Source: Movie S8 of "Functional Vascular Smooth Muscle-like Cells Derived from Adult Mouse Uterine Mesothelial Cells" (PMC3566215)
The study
The authors detach mesothelial cells from the surface of adult mouse uterine cords with trypsin, culture them in a smooth muscle differentiation medium (with serum, EGF and hydrocortisone), and test which markers and functions of vascular smooth muscle, if any, they acquire.

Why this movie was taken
It is one of a set testing drugs on multilayered cultures. Cells kept 15 days in the medium were aggregated into spheroids, which were pooled and left 24 h to spread partly on the dish. This culture was preincubated with 1 µM BQ-123, a blocker of the endothelin receptor ETA, then given 50 nM endothelin-1, a vasoconstrictor. Companion movies use endothelin-1 alone, with the ETB blocker BQ-788, or with both blockers. Phase contrast, no fluorescent marker, single panel; per the methods, one image every 20 s for 20 min, with the agonist added after 5 min. Printed clock 0 to 19 min; scale bar 200 µm. The label "+ 1 µM BQ-123" is on the first frame.

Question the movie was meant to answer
Does the culture change shape or size after endothelin-1 when ETA receptors are blocked, and if so, how much?

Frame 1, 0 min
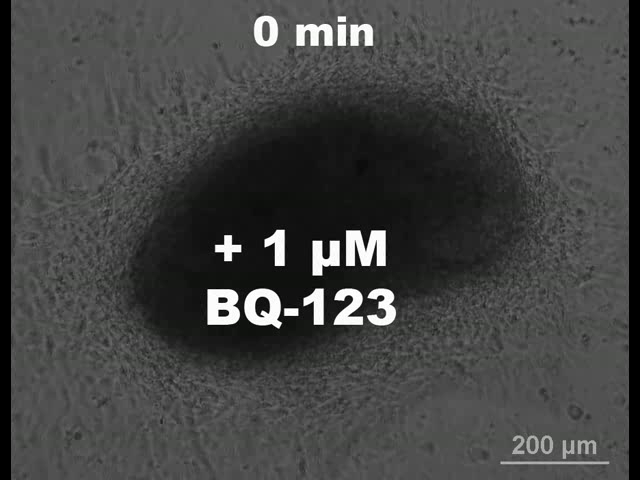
The culture is a thick aggregate of mesothelium-derived cells, part-way through settling onto the dish and not yet challenged with agonist. Its core, roughly 0.8 mm long, is packed many cells deep and lets little light through. Around it lies a thinner collar of crowded cells that have spread out of the spheroids, grading into a flatter layer of elongated cells, many pointing away from the mass. The oblong outline probably reflects several pooled spheroids fusing. The collar and outer cells presumably anchor the core, so any contraction would have to pull against those adhesions.

In vascular smooth muscle, endothelin-1 acts mainly through ETA, a Gq-coupled receptor: calcium is released from stores, myosin light chain kinase is activated, and RhoA/Rho kinase restrains the phosphatase, so actomyosin shortens the cell within minutes. ETB can couple to the same pathway in some smooth muscle. With BQ-123 occupying ETA, the test is whether these cells can still contract, through ETB or through incompletely blocked ETA, since BQ-123 is competitive.

This frame is the resting baseline, with blocker present and endothelin-1 due about 5 min in. The core's edge blends into the collar without a visible gap or tear, but one frame cannot reveal resting tone. Shrinkage of the core or inward drawing of the collar would indicate contraction.

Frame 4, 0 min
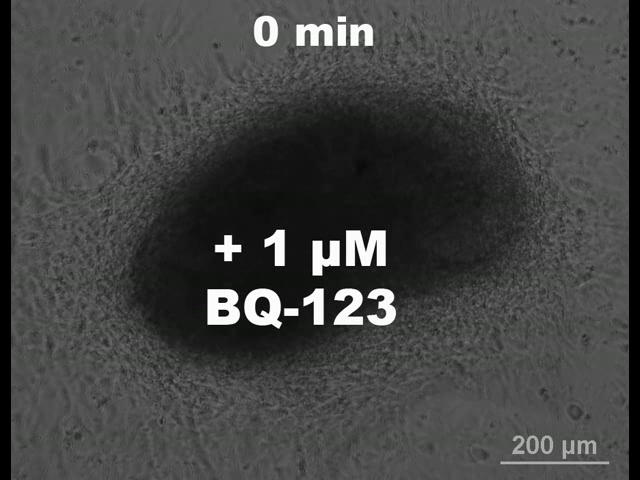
The culture is holding still: the core keeps its outline and length, and the collar cells and the elongated cells beyond them keep their positions. The slightly clearer grain within the core comes from the video encoding and does not mean that the tissue has thinned or relaxed.

The clock still reads 0 min, so endothelin-1 has not been added, and only about 20 s have passed. The stillness therefore says little about whether BQ-123 alone alters resting tone, especially as the blocker was already present when filming began. At most, the cells show no spontaneous twitching or rapid pulling on the collar. Any tension in the actomyosin is presumably balanced by adhesion to the dish and to neighbouring cells. The rest of the roughly 5 min before agonist will be the better test of a steady baseline.

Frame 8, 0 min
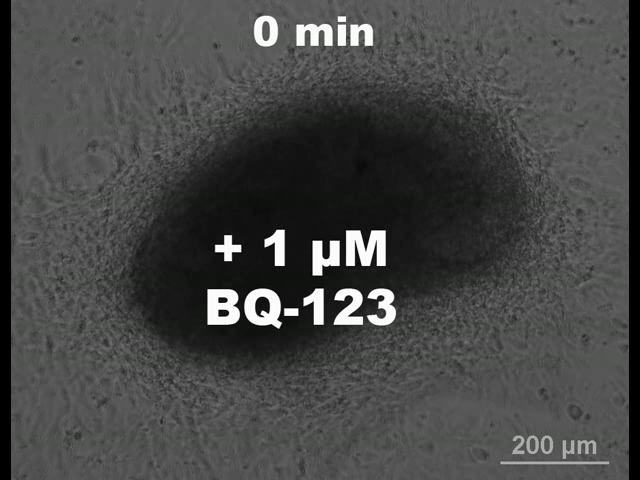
The culture remains at rest about 40 s in: the core keeps its outline, the collar cells stay packed against it, and the elongated cells beyond hold the same positions to within a fraction of a micrometre. With the clock still at 0 min, endothelin-1 has not been added, so this stillness cannot yet show whether BQ-123 prevents contraction.

It lengthens the baseline only slightly, but it gives a usable resting reference. The edge of the core and a small dense spot within it, probably a clump of cells or debris, are fixed landmarks against which later shortening can be judged. The texture of the collar and outer cells is a finer gauge still, because the core's own edge is diffuse.

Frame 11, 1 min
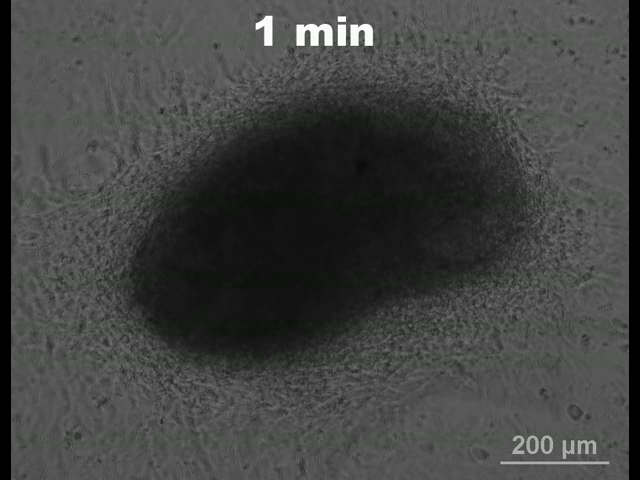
The culture is still at rest one minute in, with the ETA blocker present and endothelin-1 not due for about another 4 min. The core keeps its length and margin, the dense spot inside it has not shifted relative to the edge, and the elongated cells around the collar hold their places. Over this minute the cells neither shorten spontaneously nor relax visibly in BQ-123, so any actomyosin tension is probably balanced by adhesion to the dish and to neighbouring cells. Slow drift in tone would not show over so short a time.

With the drug label gone, the core's lower flank can be seen whole. It has a shallow indentation between a larger, denser lobe and a smaller, thinner one, which modestly supports the idea that pooled spheroids fused here.

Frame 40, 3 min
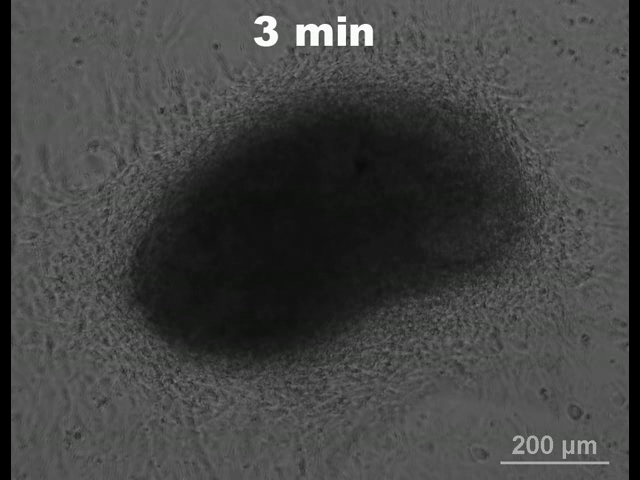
The culture is still holding its resting length about 3 min in, with ETA blocked and endothelin-1 not due for about another 2 min. The core keeps the same ends, the same notch between its two lobes and the same dense spot. The collar cells have not been drawn inward, and the elongated cells beyond them keep their places. Slight softening of the core's margin is no more than image flicker and should not be read as shortening or relaxation.

The baseline now spans about 3 min, on the scale over which agonist-driven smooth muscle typically shortens, so it is a fair control for what follows. The cells show neither spontaneous contraction waves nor a progressive loss of tone. That fits steady actomyosin tension balanced by adhesions, but equally cells carrying little tension at all; stillness alone cannot separate the two. Nor does it yet show that BQ-123 blocks anything, because no agonist should be present yet.

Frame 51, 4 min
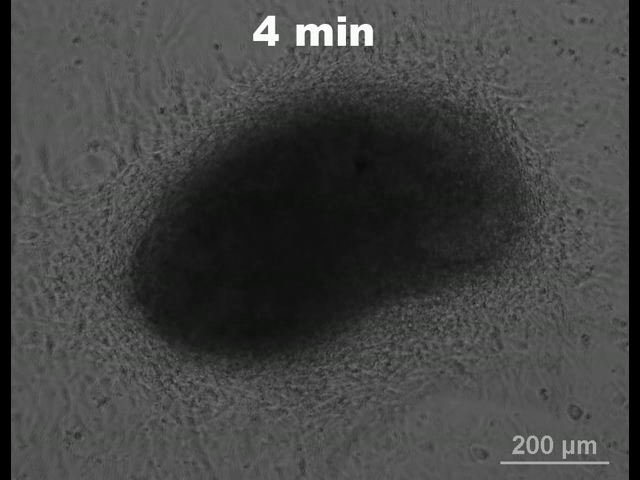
The culture is still at its resting length at 4 min, with ETA blocked and endothelin-1 due in about a minute. Both ends of the core, the notch between its lobes and the dense spot stay in place. Along the core's flank, the crowded collar cells and the elongated cells pointing away from it keep their spacing, so nothing is being drawn inward or let out.

This is close to the last look before agonist, and the baseline is flat over about 4 min. Shortening that starts after 5 min could therefore not be put down to a drift already under way, though the disturbance of adding the drug would still need ruling out. If the core instead stays still, this movie alone could not credit BQ-123: the companion culture given endothelin-1 without blocker has to show that such cells can contract.

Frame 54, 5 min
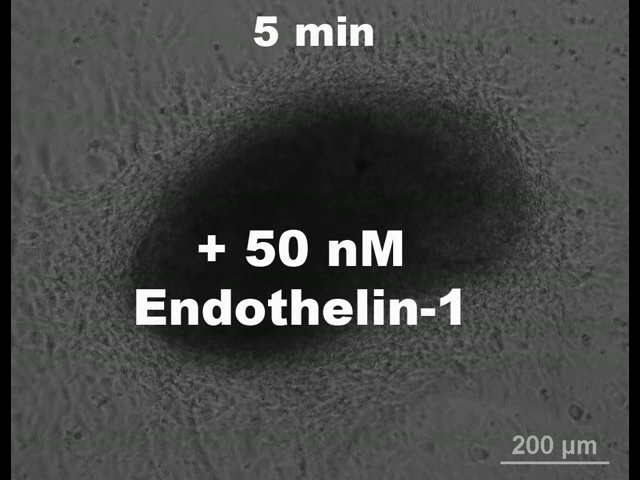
The culture meets endothelin-1 at this point, but its cells have not yet responded visibly: where the label leaves it exposed, the core keeps its margin and dense spot in place, and the collar and elongated cells beyond hold their spacing. The flat 5 min baseline is therefore complete, and adding the drug has not visibly shifted or detached the tissue.

No response this early says nothing about the block. The peptide must mix through the medium and will probably reach the exposed collar before the deep core, and calcium release and myosin phosphorylation precede visible shortening. BQ-123 is in 20-fold molar excess and was there first, which matters because endothelin-1, once bound, comes off its receptors very slowly. ETB remains free, if these cells carry it. Shortening over the next few minutes would point to ETB or to ETA escaping a competitive block.

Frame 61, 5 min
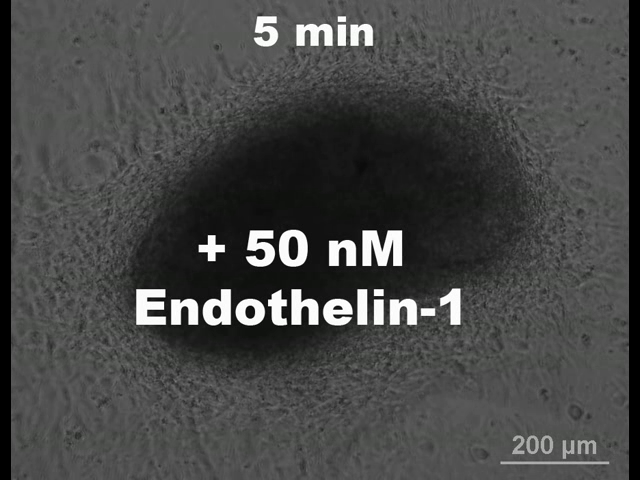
The culture still shows no response about 40 s after endothelin-1: the core keeps its visible margin and dense spot, and along its flank the collar cells and the elongated cells pointing away from it hold the same spacing. The addition slid the whole field by less than a micrometre, without tearing or drawing in any cells, so it did not disturb the tissue mechanically to any important degree.

Stillness this early is expected whether or not BQ-123 is working, because the peptide must mix, reach the cells, bind, and raise calcium and myosin phosphorylation before cells shorten. If ETB or unblocked ETA can drive actomyosin here, the first sign should probably be collar cells being drawn inward from every side, ahead of any change that can be seen in the diffuse edge of the core.

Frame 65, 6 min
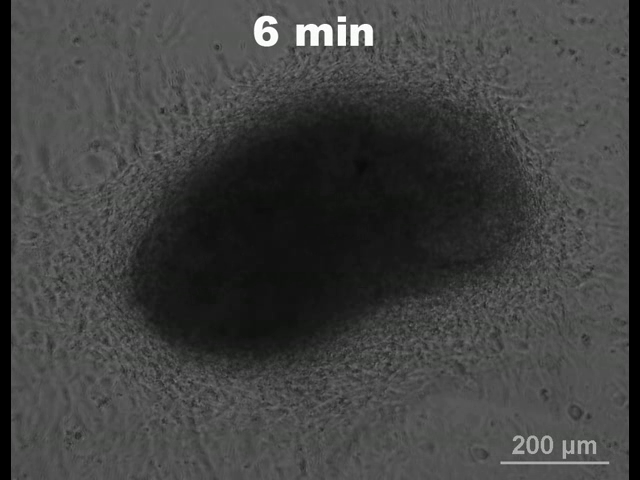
The culture has not shortened visibly about a minute into endothelin-1. Both ends of the core, the notch between its lobes and the dense spot sit where they were before agonist, and the collar cells have not been drawn inward.

The thin collar should meet the peptide first, and smooth muscle cells can begin to shorten within a minute, so its stillness argues against a fast, strong contraction through ETB or unblocked ETA. It does not exclude a slower one: the peptide probably needs minutes to penetrate the many-layered core, with receptor binding slowing it further. Cells could also be raising tension isometrically against their adhesions, which phase contrast would not reveal. The block therefore remains unproven, and the next several minutes matter most.

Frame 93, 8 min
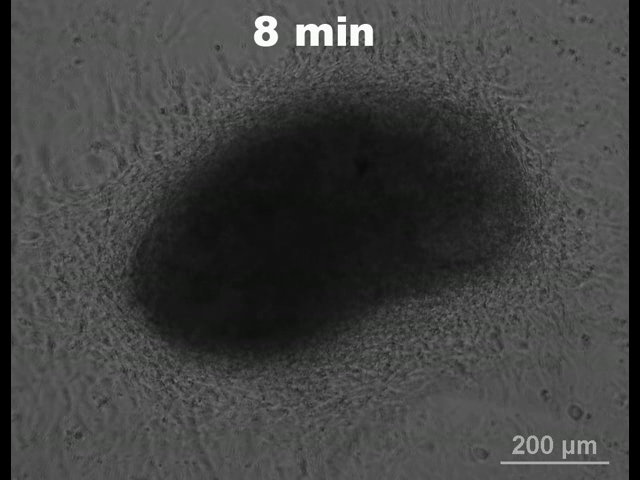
The culture is only now, 3 to 4 min into endothelin-1 with ETA blocked, at the point where a contraction might be starting. Since about 7 to 8 min on the clock, the collar and outer cells have crept toward the core by a few tenths of a micrometre, most clearly around the free end of the larger lobe. That is barely above the scatter of the baseline. The core's ends, notch and dense spot show no change by eye.

The companion culture given endothelin-1 alone is already drawing its collar in by several micrometres at this time, and so is the one with ETB blocked. So cells prepared this way can contract promptly, and the delay here fits BQ-123 holding most ETA receptors when the peptide arrives. The block may be incomplete: ETB is free, and endothelin-1 can compete for ETA whenever BQ-123 leaves it. Different culture shapes make the comparison approximate.

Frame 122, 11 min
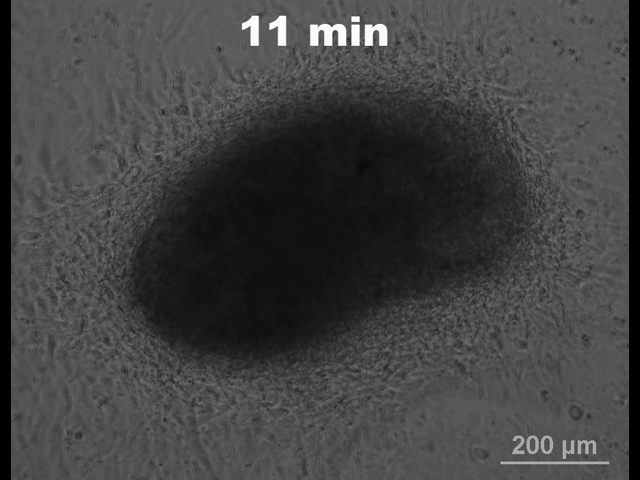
The culture has begun a slow contraction about 6 min into endothelin-1, despite the ETA blocker. Collar and outer cells are being drawn toward the core from nearly every side, by a little under 1 µm on average and about 1.5 µm beside the free end of the larger lobe. Movement converging from opposite sides means cells are pulling, whereas stage drift would carry everything one way. It fades with distance from the mass, as expected if the thick tissue is the source and adhesions to the dish resist it.

The core's outline looks unchanged by eye because so small a shortening is lost in its diffuse edge. The late, gradual start is unlike the companion culture given endothelin-1 alone, which had started within about 2 min. Probably BQ-123 excludes the peptide from most ETA at first, and force builds through ETB or as endothelin-1 slowly captures ETA; this movie cannot say which.

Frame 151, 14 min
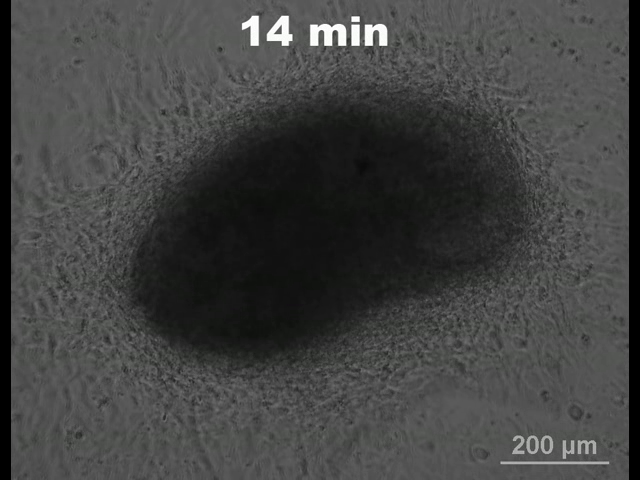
The culture keeps contracting, slowly and steadily, 9 min into endothelin-1 with ETA blocked. Collar and outer cells have now moved about 2 µm toward the core on average, and about 3 µm beside the free end of the larger lobe, at close to half a micrometre per minute. The flank next to the notch also moves inward, once a slow drift of the whole field is allowed for. The lobes, notch and dense spot keep their arrangement, so the mass is tightening as a unit.

The block is therefore incomplete. In human uterine artery, 1 µM BQ-123 halved the response to 10 nM endothelin-1, blocking ETB as well reduced it slightly more, and a saturating dose largely overcame both (PMC3027698). A similar leak is plausible here at 50 nM, through ETB or through ETA regained from a competitive blocker. The companion culture with both blockers shows no convergent movement by this time, which makes spontaneous tightening an unlikely cause.

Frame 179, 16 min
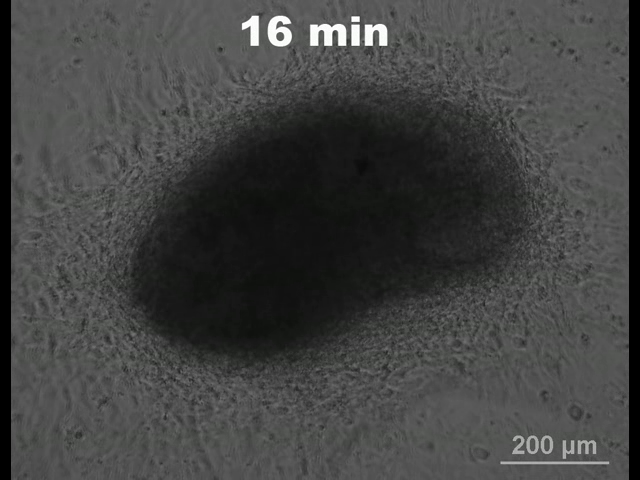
The culture goes on tightening without a pause nearly 12 min into endothelin-1. Cells around the mass have moved about 3 µm inward on average and about 4 µm beside the free end of the larger lobe. Near the notch and the smaller lobe the cells are also drawn in, by some 2 to 3 µm. Cells more than about 250 µm from the mass hardly move, so the pull is dissipated through adhesions to the dish.

The shortening is only about 1% of the core's length, which is why its ends and notch look fixed by eye. Both lobes take part, so the response is not confined to the thinner one, where peptide should penetrate sooner. A steady rate with no plateau fits gradual recruitment, as peptide penetrates or as long-lived endothelin-1 binding accumulates against BQ-123. The companion with only ETB blocked contracts sooner and further, which places most of the prompt response on ETA.

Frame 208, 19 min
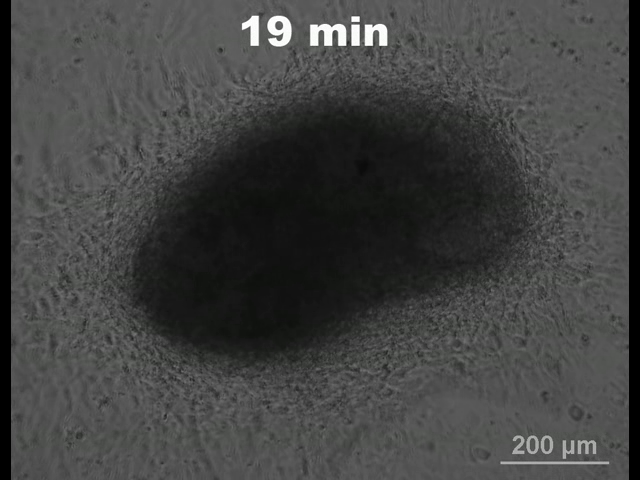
The culture is still contracting slowly as the recording nears its end, about 14 min into endothelin-1 with the ETA blocker present. Cells around the mass have moved about 4 µm toward it on average, and 5 to 6 µm beside the free end of the larger lobe. Both ends have come in, so the core has shortened by roughly 10 µm, a little over 1% of its length. The two-lobed shape is kept and nothing has detached.

BQ-123 therefore delays and weakens the response without abolishing it. The companion cultures move earlier and further with endothelin-1 alone (the most mobile cells travel 10 to 16 µm, against 5 to 6 µm here) or with BQ-788, and show no convergence with both blockers. The residual pull most simply runs through ETB. Slow displacement of BQ-123 from ETA by endothelin-1 remains possible and would suit a response that has not levelled off. One differently shaped culture per condition makes the size of the effect approximate.

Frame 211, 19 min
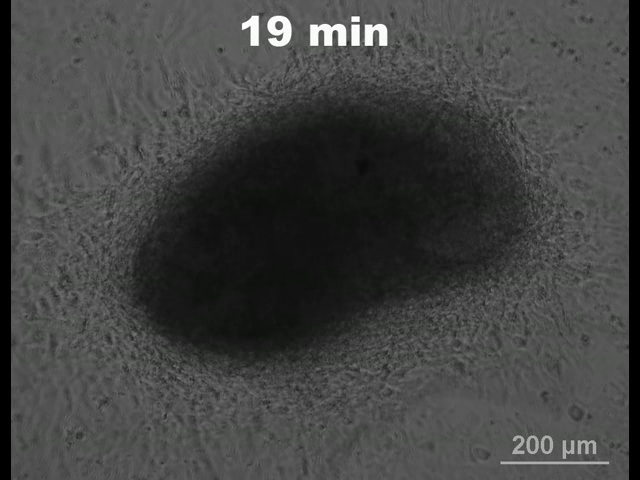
The culture shows no further change by eye in the 20 s since the last note, and the cells around it have moved inward by only about another 0.1 µm, in keeping with the slow pace already established. The pull has been neither released nor levelled off by the time filming stops, so the final extent of this contraction is unknown.

The result is a late, weak and sustained contraction with ETA blocked. Sustained shortening suits endothelin-1, whose receptor binding is long-lived and which can keep myosin phosphorylated through Rho kinase in vascular smooth muscle, but neither calcium nor phosphorylation is reported here. A longer recording would show whether BQ-123 only slows the response or also lowers its final size.

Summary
Mesothelium-derived cells form a two-lobed core, about 0.77 mm long, anchored by a crowded collar and elongated outer cells. In vascular smooth muscle, endothelin-1 acts through ETA, and sometimes ETB, to raise calcium and activate Rho kinase, so actomyosin shortens the cells. Here BQ-123 occupies ETA beforehand. From 0 to 5 min the baseline is flat. After endothelin-1 at 5 min the culture stays still for another 2 to 3 min, then begins to contract slowly.

From about 8 min, collar and outer cells move toward the core from every side: a little under 1 µm on average by 11 min, 2 µm by 14 min and 4 µm by 19 min, with 5 to 6 µm at the free end of the larger lobe. The pull fades to nothing beyond about 250 µm and has not levelled off at the end. It is too small to notice by eye against the core's diffuse edge, and a slow drift of the whole field partly hides it on the notch side. BQ-123 probably prevents most early ETA signalling but does not abolish contraction.

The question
With ETA blocked, the culture does change size, but late and little: the core shortens by roughly 10 µm, a little over 1%, and keeps its two-lobed shape. The 1 to 5 min frames set the baseline; those at 11, 14 and 19 min show the contraction growing. In companion movies, cultures given endothelin-1 alone or with BQ-788 start within about 2 min and their most mobile cells move two to three times as far, while the culture with both blockers shows no convergent movement. Together these suggest that ETA carries the prompt response and that blocking it leaves a weak residue. The movie answers the size and shape question for this one culture. It cannot identify the receptor behind the residue, and differing culture shapes make the comparison of amounts approximate.

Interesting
1. The contraction starts about 3 min after endothelin-1 and then continues at nearly half a micrometre per minute with no plateau. This may be ETB signalling, or endothelin-1 slowly capturing ETA from a competitive blocker. High confidence in the slow contraction, low in its cause. Record for longer, raise the BQ-123 dose, and test a selective ETB agonist such as sarafotoxin S6c.

2. Both blockers together leave no contraction, although BQ-788 alone spares it. That suggests ETB carries the residue, but BQ-788 may also add to the ETA block: in human pulmonary artery smooth muscle cells its apparent Kb against endothelin-1 was about 0.12 µM (PMC3471877). The culture with both blockers is also thinner. Moderate confidence. Repeat in matched cultures, ideally after deleting ETB, and finish with high potassium to show that each can contract.

3. The ends of the long axis are drawn in most, especially at the larger lobe. A longer contractile path, or weaker adhesion at that end, could explain it. Moderate confidence for the pattern, low for its cause. Measure force on a soft gel, and map contractile markers and fluorescent peptide penetration.

